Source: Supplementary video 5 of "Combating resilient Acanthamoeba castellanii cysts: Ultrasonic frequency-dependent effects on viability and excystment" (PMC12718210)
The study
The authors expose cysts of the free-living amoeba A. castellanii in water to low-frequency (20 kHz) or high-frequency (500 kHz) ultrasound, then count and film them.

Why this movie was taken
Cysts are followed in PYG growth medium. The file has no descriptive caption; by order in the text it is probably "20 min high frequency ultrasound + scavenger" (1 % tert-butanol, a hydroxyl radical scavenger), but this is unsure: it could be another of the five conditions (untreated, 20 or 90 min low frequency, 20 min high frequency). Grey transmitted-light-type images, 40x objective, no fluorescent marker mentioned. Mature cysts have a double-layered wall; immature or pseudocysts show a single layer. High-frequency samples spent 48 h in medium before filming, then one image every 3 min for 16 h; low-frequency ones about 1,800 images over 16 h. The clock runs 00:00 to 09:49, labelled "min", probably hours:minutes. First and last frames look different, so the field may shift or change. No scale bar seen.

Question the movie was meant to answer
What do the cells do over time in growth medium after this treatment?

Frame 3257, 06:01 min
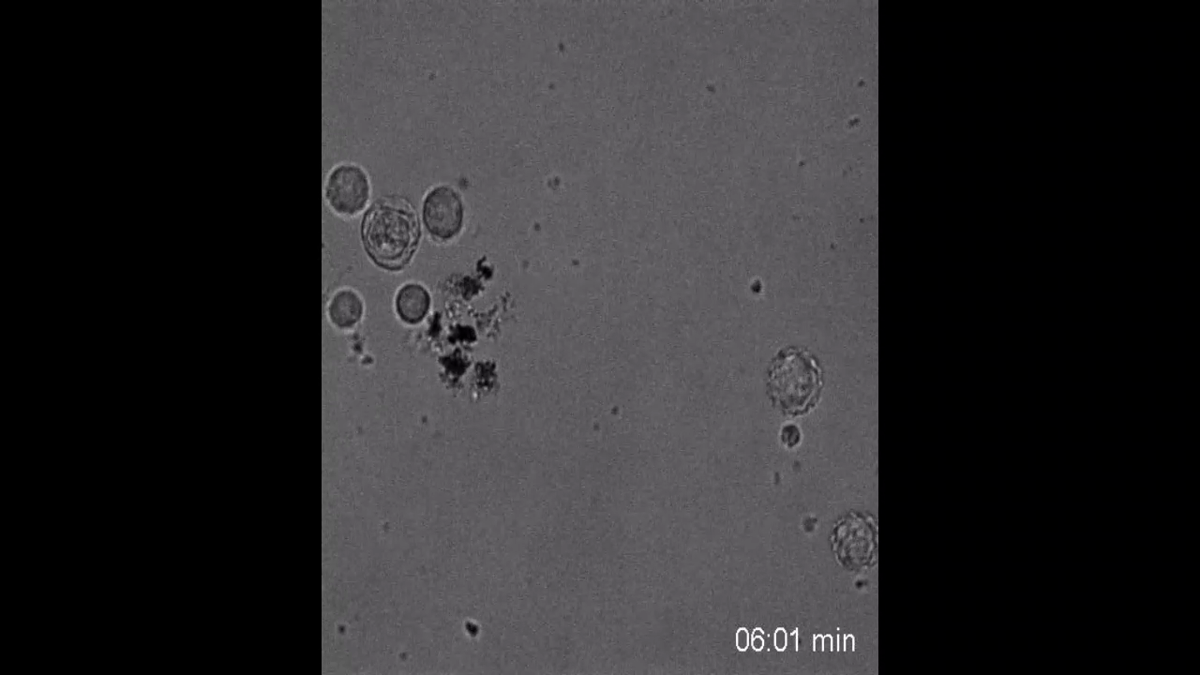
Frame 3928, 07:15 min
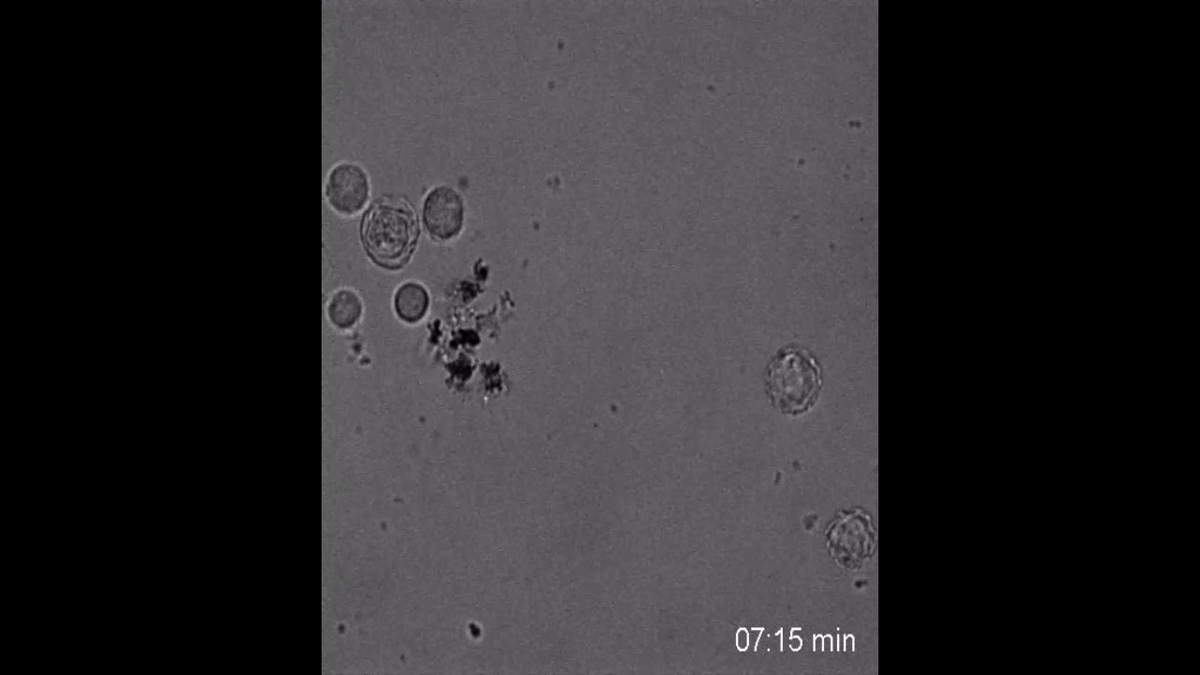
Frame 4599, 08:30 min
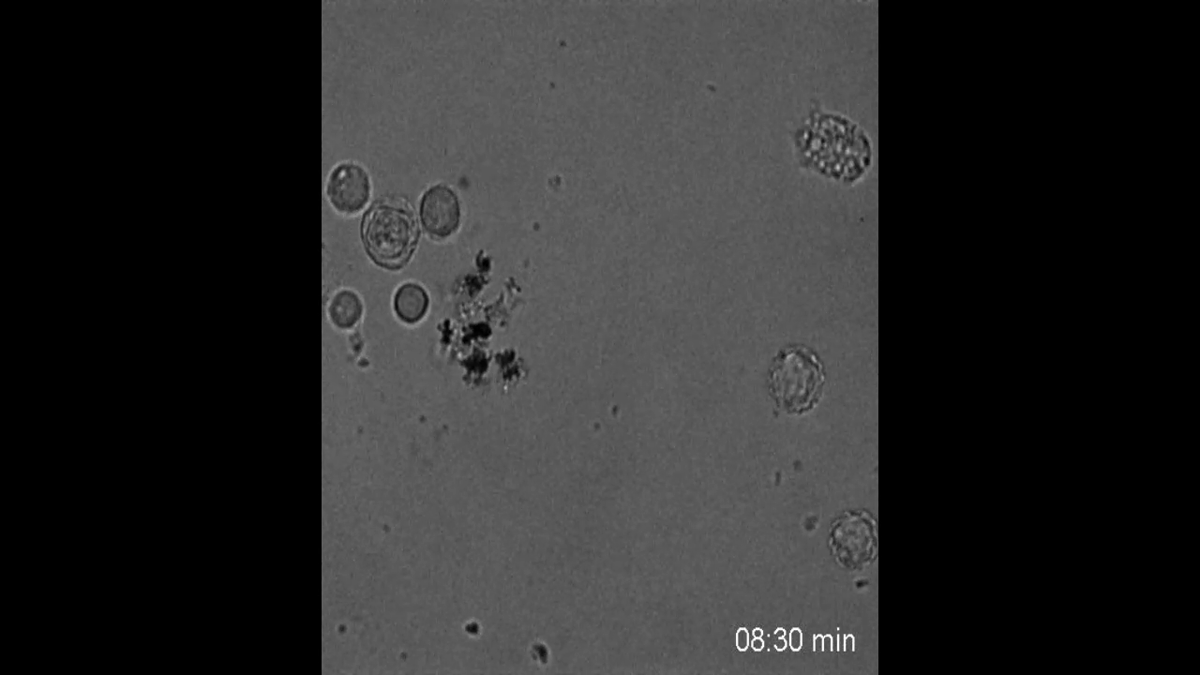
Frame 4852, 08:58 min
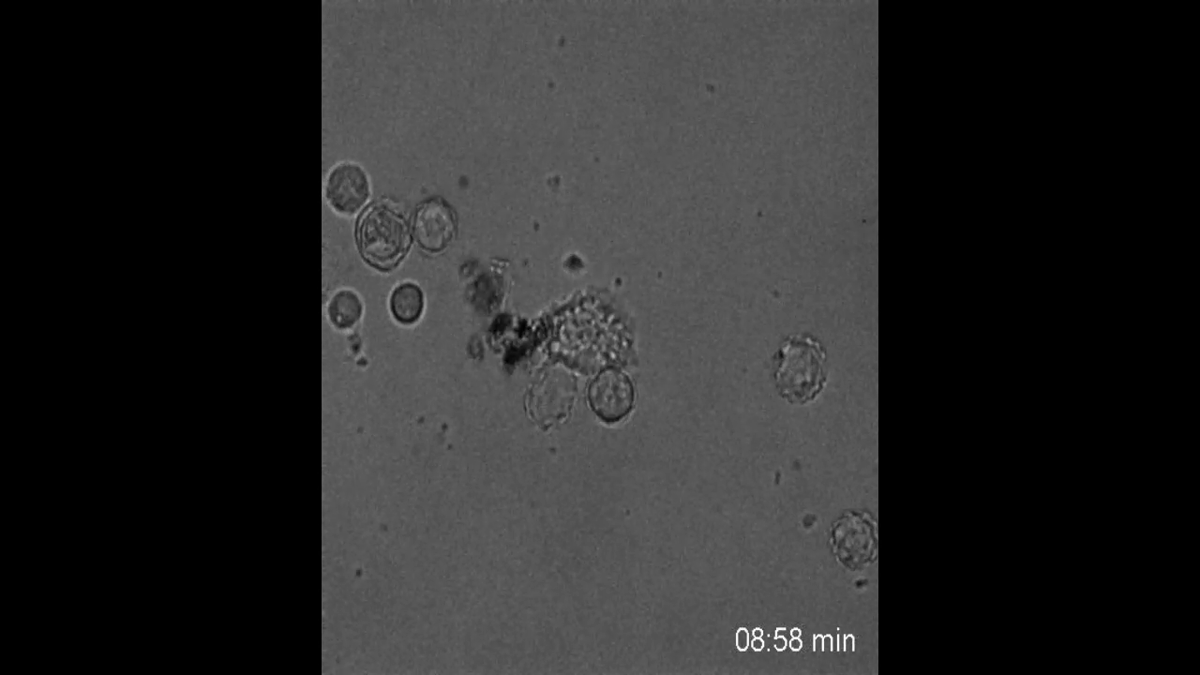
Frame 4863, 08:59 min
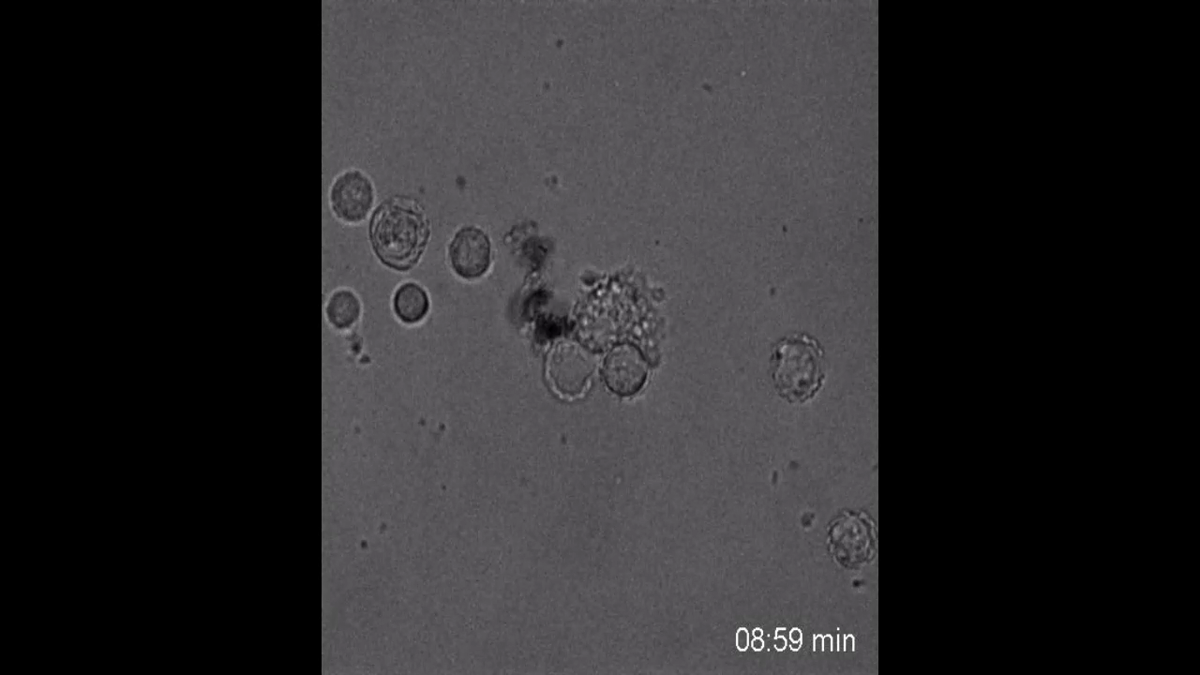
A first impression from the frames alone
Closed mature cyst with a cyclic vacuole-like body. Seen: my notes record a dark round body that grows over two or three clock minutes and then vanishes, most often about every four clock minutes from 07:17 to 07:56, while the ectocyst hardly moves. A dark round body stands out inside it at frames 3947 and 4099 and is not evident at 5010 or 5162. Earlier appearances and losses occur at 04:50-04:56 and 05:21-06:10. Known: a contractile vacuole fills slowly and empties suddenly, and in Colpoda its pulsation is the first sign of excystment [PMC4070682]. Inference: this walled cell is alive and regulating water, yet does not open during hours in food. That would be a partly awake state, either stalled excystment or incomplete dormancy. Scoring only open or crawling cells would miss it.

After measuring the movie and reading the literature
A pulsing vacuole inside a closed amoeba cyst
Inside one closed Acanthamoeba cyst, and briefly in a neighbouring one, a small round body repeatedly swells and vanishes, most likely a working contractile vacuole in a cell that is alive but still walled in.

What could not be tested comes first: there is no z-stack, no faster sampling, no osmotic shift and no known fate, so a contractile vacuole is inferred from shape and timing, in one cyst.

Dormant Acanthamoeba cysts should look still inside. This one does not. It drifts in already walled and settles near the right edge, and a dark round body repeatedly swells and disappears inside it. Two small lobes become one round body, which enlarges and is gone in the next image, then begins again nearby.

With the cyst registered on its wall alone, a strong dark spot is present in about half of the images in two bouts and in 2 % between 390 and 430. Background, a multi-walled cyst and two smooth cells stay far lower. Within the bouts the signal does not follow wall sharpness or the edge cyst; over the whole series it does so weakly (r 0.26 with the wall). In the bout the first reader chose there are 14 collapses, typically 3-5 images apart, with gradual growth and sudden loss (skew -0.74, 0.2 % of shuffles). Strict periodicity is not established (p 0.17). The earlier bout collapses mostly every second image, at the sampling limit, and shows no sawtooth.

Two things change the original reading. The edge cyst, offered as a quiet control, shows two short similar spells by eye, though only 3.3 % of its images pass the threshold. And the body's site moves around the cell, while some rests contain intermittent bright spots. The vacuole may therefore keep working while passing above or below focus. This is only suggestive: the bright spells lack the sawtooth, images 366-390 have none, and after 515 both signals are rare. True pauses remain possible.

A contractile vacuole in a living walled cell is the best explanation (75 %). A droplet crossing the focal plane is the main rival; it fits the drift and brightness change but not the repeated growth and abrupt loss.

Stalled excystment is not shown. The cyst may be unfinished rather than awakening, and an amoeba carries it off near the end. The time scale is unsafe, and this film's look groups it with mmc3 and mmc4 rather than the two films that match the high-frequency Methods. Eleven scorable cysts in the four other movies show no pulses, though three of those films are labelled 3 minutes per image.

The source text and Figs 1-2 report nothing of this. Pulsation in a closed cyst is known in Colpoda. No Acanthamoeba report was found, but the classical excystment papers were not reached. What is left as new is one filmed example.

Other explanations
1. Lipid droplet or granule moving through focus: 15 %. For: intermittent bright spots, slow drift, undirected time course in the earlier bout. Against: growth for 2-4 images then one-image loss in the later bout (skew rank 0.2 %), repeats near the same place, two-lobed body becoming one round body (frames 4033-4042). 
2. Stage or focus flicker, compression or noise: 2 %. For: weak whole-series correlation with wall sharpness (0.26). Against: none within the bouts, and controls are flat. 
3. Bacterium or engulfed particle in the cyst: 3 %. Against: repeated vanishing. 
4. Other: 5 %. 
Separate question, period: about 40 % that the 4-image interval is an alias of a faster cycle. For: the earlier bout alternates every 2 images, the sampling limit. Against: several consecutive graded growth runs. 
Separate question, cell state: recently formed or immature cyst still expelling water, about 30 %. For: trophozoites share the field and the cyst drifted in already walled, history unknown. Against: rumpled ectocyst, growth medium.

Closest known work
Nearest opened: PMC4070682 (passages), Colpoda cucullus. Contractile vacuole pulsation begins inside the cyst about 30 min after induction, is preceded by cyclosis, lasts about 30 min and gives way to an excystment vacuole that ruptures the wall. Same: pulsation and internal motion in a closed cyst. Differs: a ciliate, and emergence follows; here an amoeba, with no emergence seen. Left as new: one Acanthamoeba example on film. 
PMC13731103 (abstract only, not opened): Vorticella; contractile vacuole formation and rhythm mark release from the cyst. 
PMC11945136 (passages opened): Acanthamoeba encystment/excystment review; asynchronous excystment; no contractile-vacuole passage returned. It cites Mattar & Byers 1971 on excystment morphology, not reached here; that work could well describe a vacuole in activated cysts. 
PMC9511172, PMC6857129 (keyword passages opened): excystment stimulation; ion transport; no pulsation in the passages returned. 
PMC12502773 (keyword passages opened): excystation assay; no vacuole passage returned. 
PMC10100856 (passages opened): contractile vacuoles in A. castellanii trophozoites, large and clear, periodically expelling water.

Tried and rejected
First-pass template tracking lost the cyst after about image 490, and shape-centring jumped when particles passed; both were replaced by wall-only registration. Strict periodicity was tested and not significant; the bright spells were tested for the same sawtooth and did not show it. The idea of true activity bouts separated by rest is weakened, not refuted, by bright spots in some rests. A whole-field scan for transient spots mostly marked moving debris and walls. Reading intermediate file frames failed: only every 9th is kept.

